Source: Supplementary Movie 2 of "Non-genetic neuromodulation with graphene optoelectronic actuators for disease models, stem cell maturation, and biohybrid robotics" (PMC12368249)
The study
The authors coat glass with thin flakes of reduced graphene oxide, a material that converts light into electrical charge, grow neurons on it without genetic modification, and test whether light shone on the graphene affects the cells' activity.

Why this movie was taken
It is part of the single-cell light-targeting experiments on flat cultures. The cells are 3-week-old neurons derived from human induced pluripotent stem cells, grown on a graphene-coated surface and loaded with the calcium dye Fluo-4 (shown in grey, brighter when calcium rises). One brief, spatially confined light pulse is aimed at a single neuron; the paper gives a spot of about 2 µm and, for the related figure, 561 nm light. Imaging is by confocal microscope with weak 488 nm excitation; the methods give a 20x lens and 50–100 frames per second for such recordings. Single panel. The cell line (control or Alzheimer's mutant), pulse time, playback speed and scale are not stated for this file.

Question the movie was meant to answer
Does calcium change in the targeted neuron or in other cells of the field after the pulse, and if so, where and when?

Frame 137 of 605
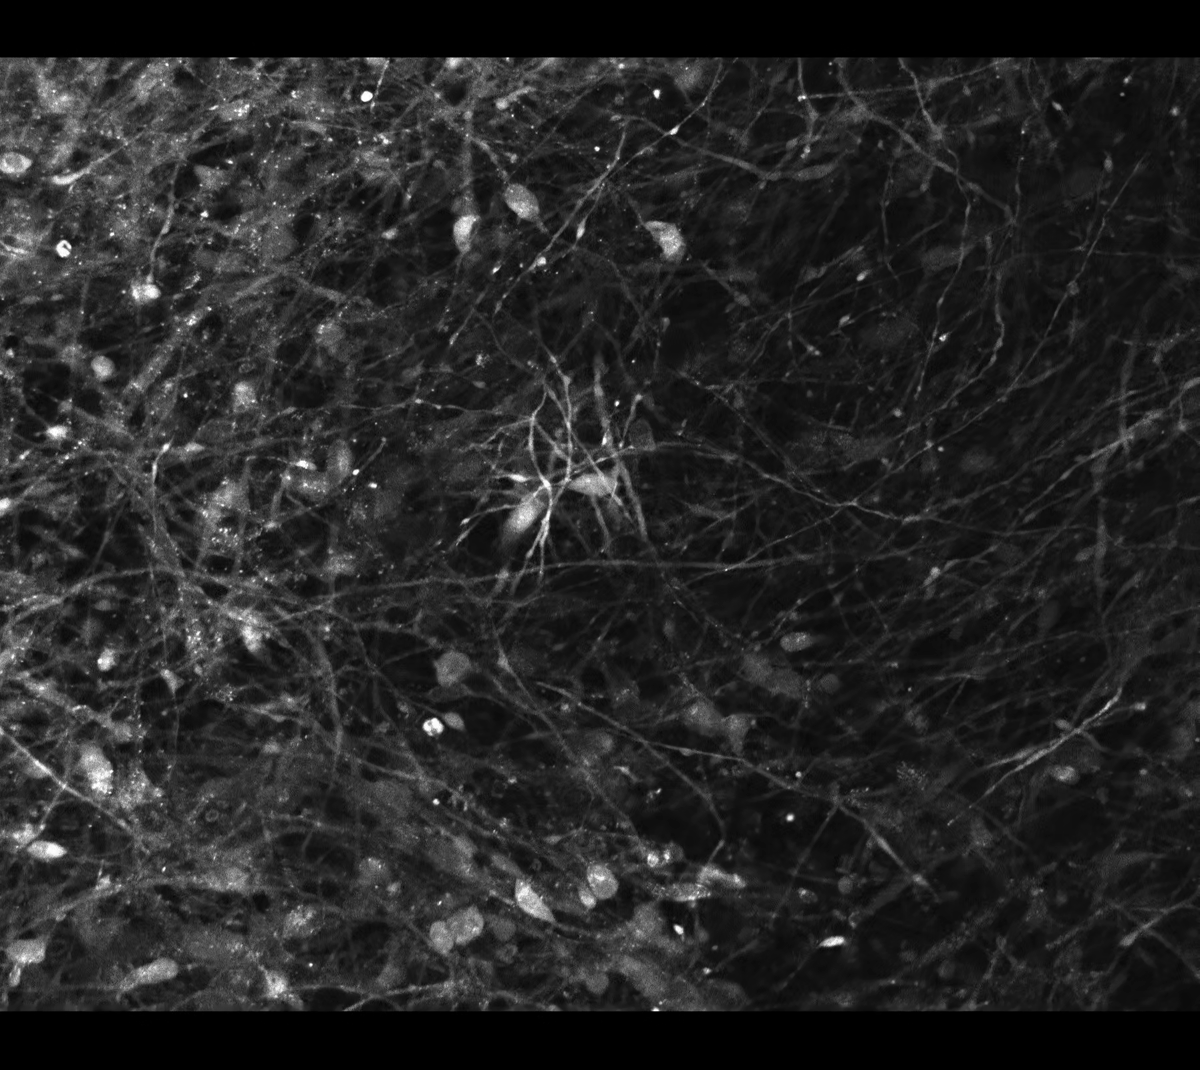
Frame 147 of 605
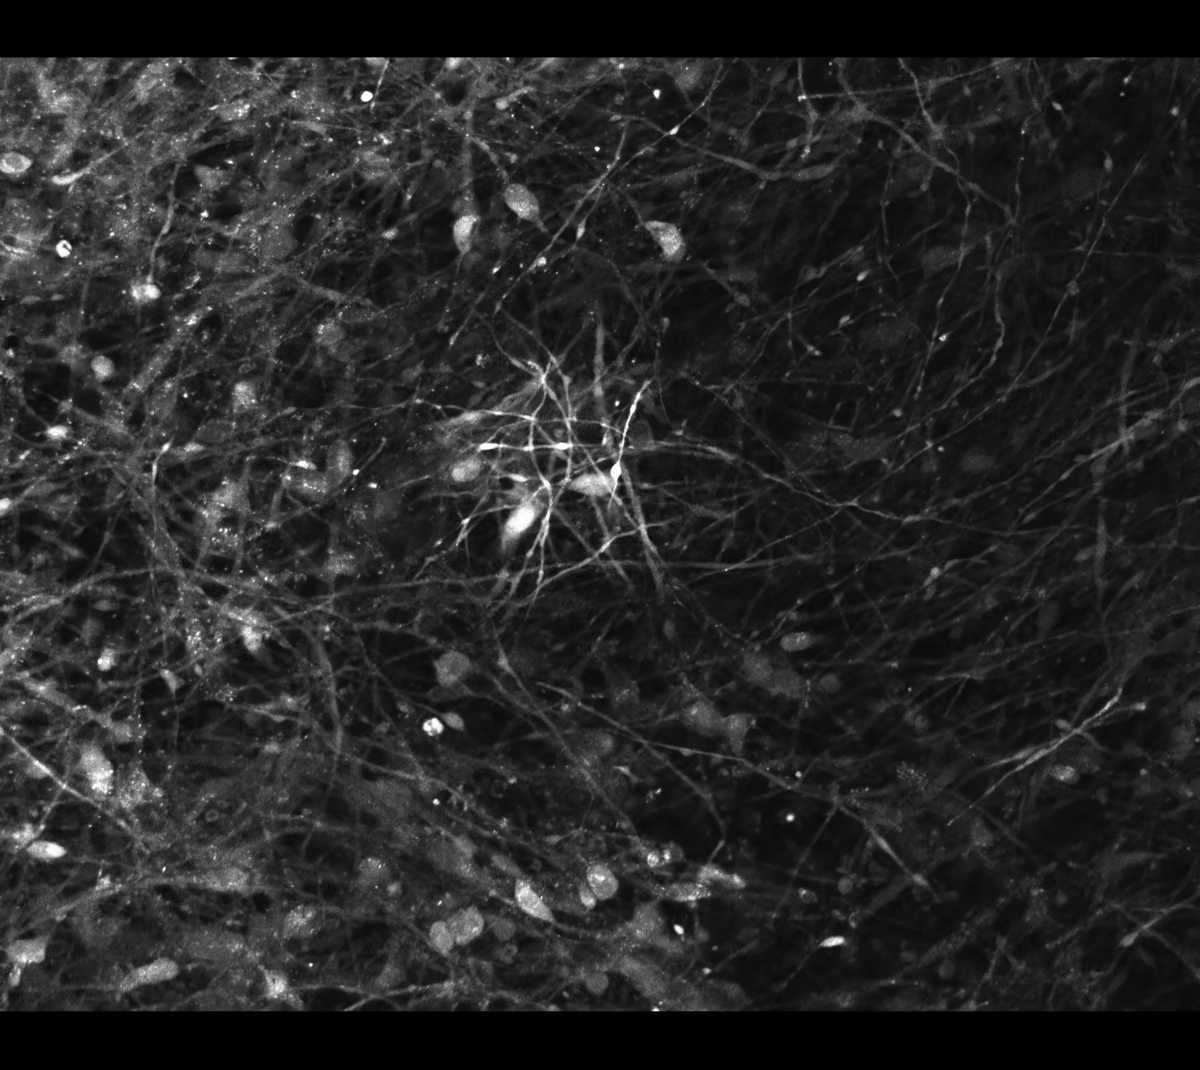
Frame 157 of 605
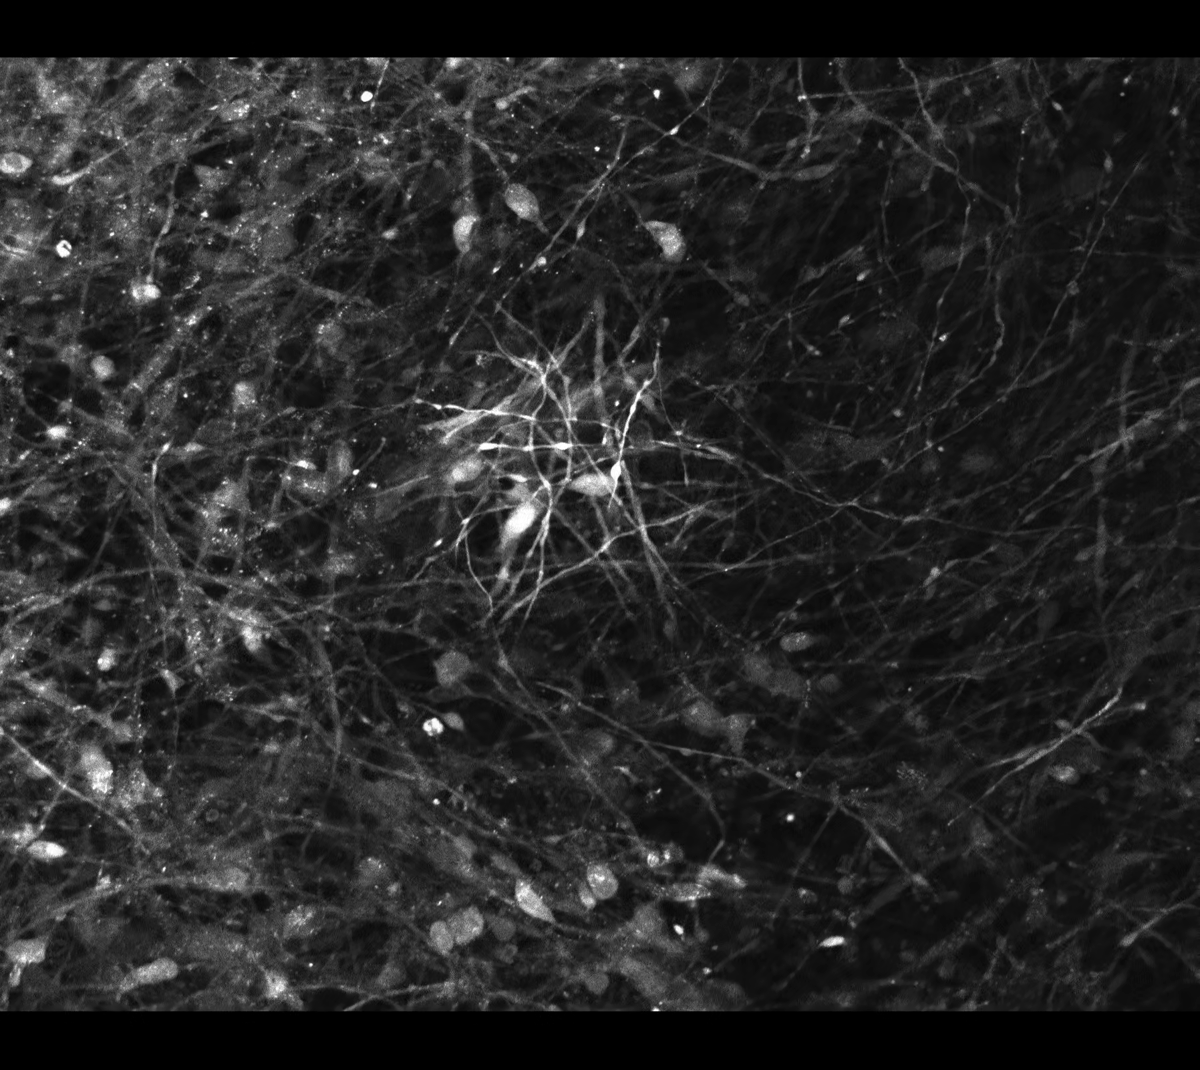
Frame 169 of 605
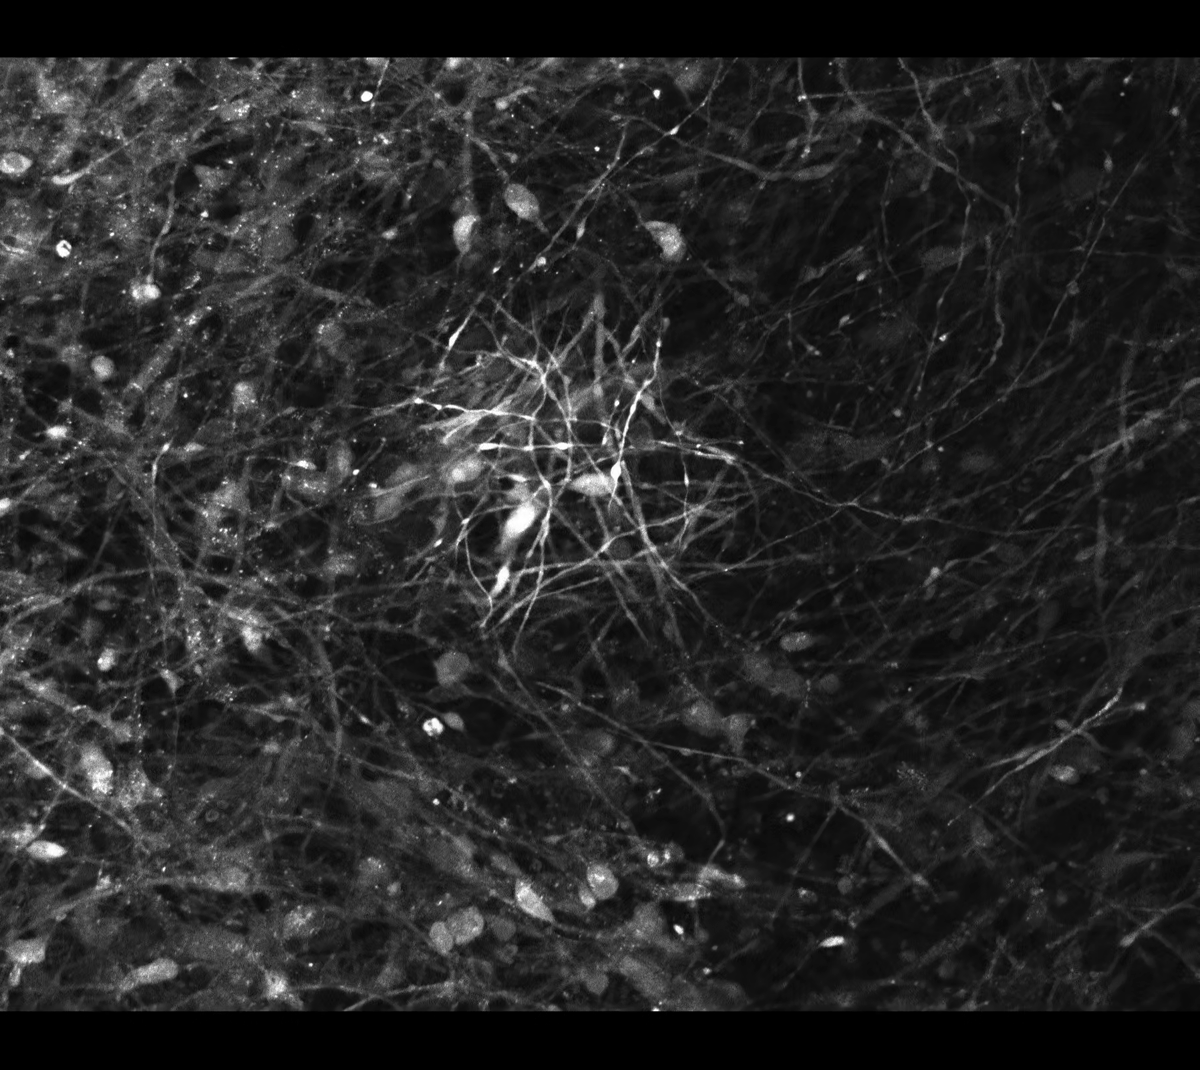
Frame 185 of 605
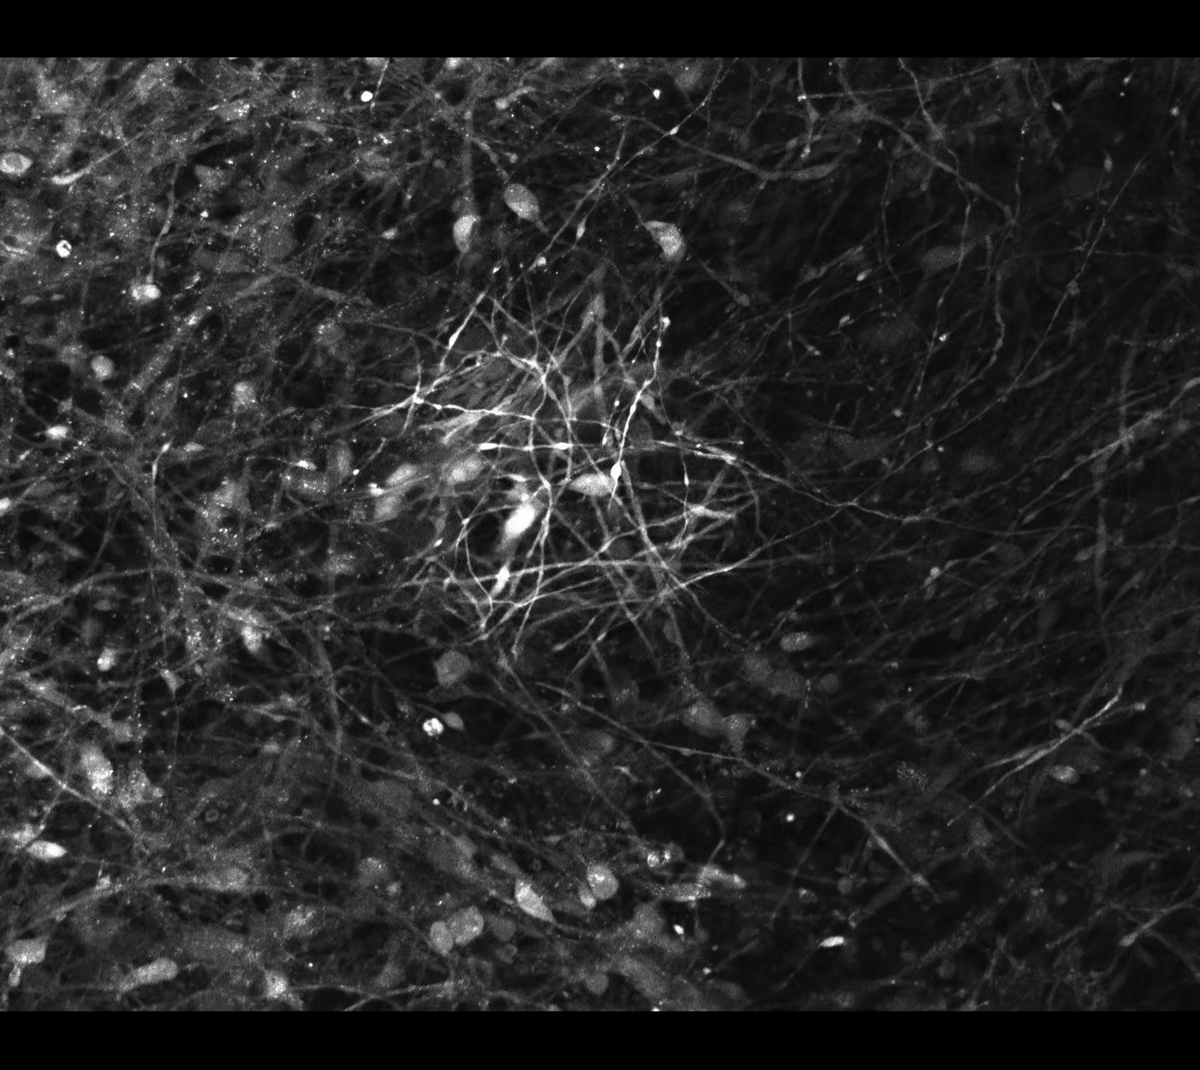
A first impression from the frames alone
A nearly circular calcium front crosses unrelated fibres and slows like diffusion from one point. Seen: after onset, differently oriented fibres and several somata light inside a roughly shared round boundary. A rough reading of its radius from the contact sheets (frames 121 to 185) gives radius squared divided by time since onset as about constant, and advance slows further by frame 209. Known: spikes cross this distance in milliseconds and follow cell outlines, whereas a diffusing messenger ignores cell identity and slows. Inference: the main spread is probably carried by an extracellular signal (glutamate, ATP, potassium or a light-generated reactive species) and not by synaptic relay. If so, 'network activation' after the pulse would largely be volume transmission. Growth that continues this long also suggests either a source that keeps releasing or receptors with a low threshold, because a threshold contour from a single brief release should stall.

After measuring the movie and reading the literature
Calcium spreads as a slow, round patch
After one tiny light pulse on graphene-grown human neurons, calcium rises in a slow, nearly round, slowing patch that crosses fibres of many directions (seen in 3 of 3 recorded fields), which suggests, without proving, a chemical spreading from the spot more than spikes running along connected cells.

The tests that would settle the cause (TTX, glutamate blockers, apyrase, gap-junction blockers, flow, the pulse without graphene) are not in this material. What follows separates what is seen from what is inferred.

Seen. A firing neuron sends its spike down its own branches in milliseconds. Here, between frames 115 and 117, a small knot of neurites round a gap lights and nothing elsewhere changes. Two of two nearby somata follow later. A disc then grows, and at frames 169-185 its radius varies by 3% over twelve directions. In 3 of 4 distance bands, fibres lying across the spread light no later than those pointing outward; in the outermost band the outward ones lead. The round spread appears in 3 of 3 fields: this movie and both in Movie 3.

'Slows like diffusion' needs correction. Radius squared over time is constant only within about 20%. The front first moves at nearly constant speed, then levels near 110 half-resolution pixels; a saturating curve clearly beats a square-root law. Square-root growth describes 1 of 3 fields at best (WTAD), and even there a saturating curve fits a little better; the mutant field grows with exponent 0.8-0.9. Past the edge the disc breaks up and one measured fibre carries calcium onward.

Inferred. The best reading is that something released at the spot spreads outside cells and raises calcium where it arrives, with relay or continued release early on. I lower this to 0.60. Two results hold it back: path length along lit structure predicts onset as well as straight-line distance does, and onset gradients along fibres are steeper than a purely radial front predicts, 0.47 against 0.12 frames per pixel on 691 near-tangential segments. Noise inflates such slopes, but a slow relay through gap junctions or a dense mesh stays a serious rival (0.27). Spikes and synapses as main carrier are unlikely (0.08), though they may follow. Injury at the spot is a possible, untested source: the pulse came through a MicroPoint module and calcium near the spot stays high for hundreds of frames.

The paper plots the rings in Fig. 4h but reads them as network propagation; a referee queried the speed and was told calcium is slow, which does not explain delay growing with distance. Slowing waves from a stimulated or injured cell, carried distally by ATP, are known in astrocytes and endothelium. The kind is known; this case matters because the disease comparison in Fig. 4 treats the spread as connectivity.

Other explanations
1. Slow calcium relay through gap junctions or inside a dense, isotropic neurite/glia mesh (0.27): fits near-linear early speed, fibre-led rim and the excess along-fibre gradients; equal geodesic and radial prediction leaves it open. Against: tangential fibres not late in 3 of 4 bands.
2. Synaptic/action-potential relay, the authors' reading, as main carrier (0.08): spikes should cross within a frame or two and follow cells; near somata light after neurites. The left cell's jump and multi-spike pixels in Fig. 4g allow spiking as a secondary event.
3. Spreading-depolarisation-like potassium/glutamate reaction-diffusion: a variant of the extracellular reading, included in its 0.60; fits early linear growth, less well the early stall.
4. Optical artefact, heat or stray light (below 0.05): far field does not change at the pulse, and cells light one by one for hundreds of frames.
5. Authors' reply that calcium is slow in immature neurons: explains slow rises within a cell, not delay that grows with distance.

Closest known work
Nearest opened: PMC5640625 (passages): point mechanical stimulus of cultured astrocytes gives a faster proximal wave needing gap junctions (22.6 um/s) and a slower distal wave (9.3 um/s) carried by diffusing ATP, probably with continuous release. Same: fast-then-slow spread from a point. Differs: astrocytes, mechanical stimulus, drugs used.
PMC13738708 (abstract only; preprint): single-cell laser injury in endothelium gives a coherent front that slows and stops at 197 um, consistent with ATP diffusion. Same: laser start and slowing. Differs: endothelium, known injury, blockers.
PMC6274492 (passages): single-neuron laser ablation calibrated to avoid cytosol outflow left neighbours unaffected; shows such waves are not inevitable.
Not opened (abstracts only): PMC11023258 (laser membrane disruption, corneal epithelium); PMC11405283 (graphene oxide electrodes, astrocyte calcium).
Left as new: the same kind of slowing round front in human stem-cell neurons after a graphene-targeted light pulse, with measured roundness and growth law, where the paper reads connectivity. 8 title/abstract searches found no paper stating this.

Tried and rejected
Pure square-root growth, instantaneous release and steady point source all fit the main movie worse than a saturating curve; the release fits hit parameter bounds and do not discriminate. Radius versus geodesic path: no discrimination. Along-fibre slope test: mean slope agrees with a radial front, but absolute gradients exceed it in all 4 orientation classes, so not decisive. A diffusion coefficient from the main movie: rejected, no time or scale. Flow skew: none seen. Frame-difference jumps every ~200 frames taken as compression refreshes; the radius curve is smooth across them. Movie 3 aspect: tested with and without an assumed 1.3 correction, same conclusion. Half-rise onsets gave the same pattern.

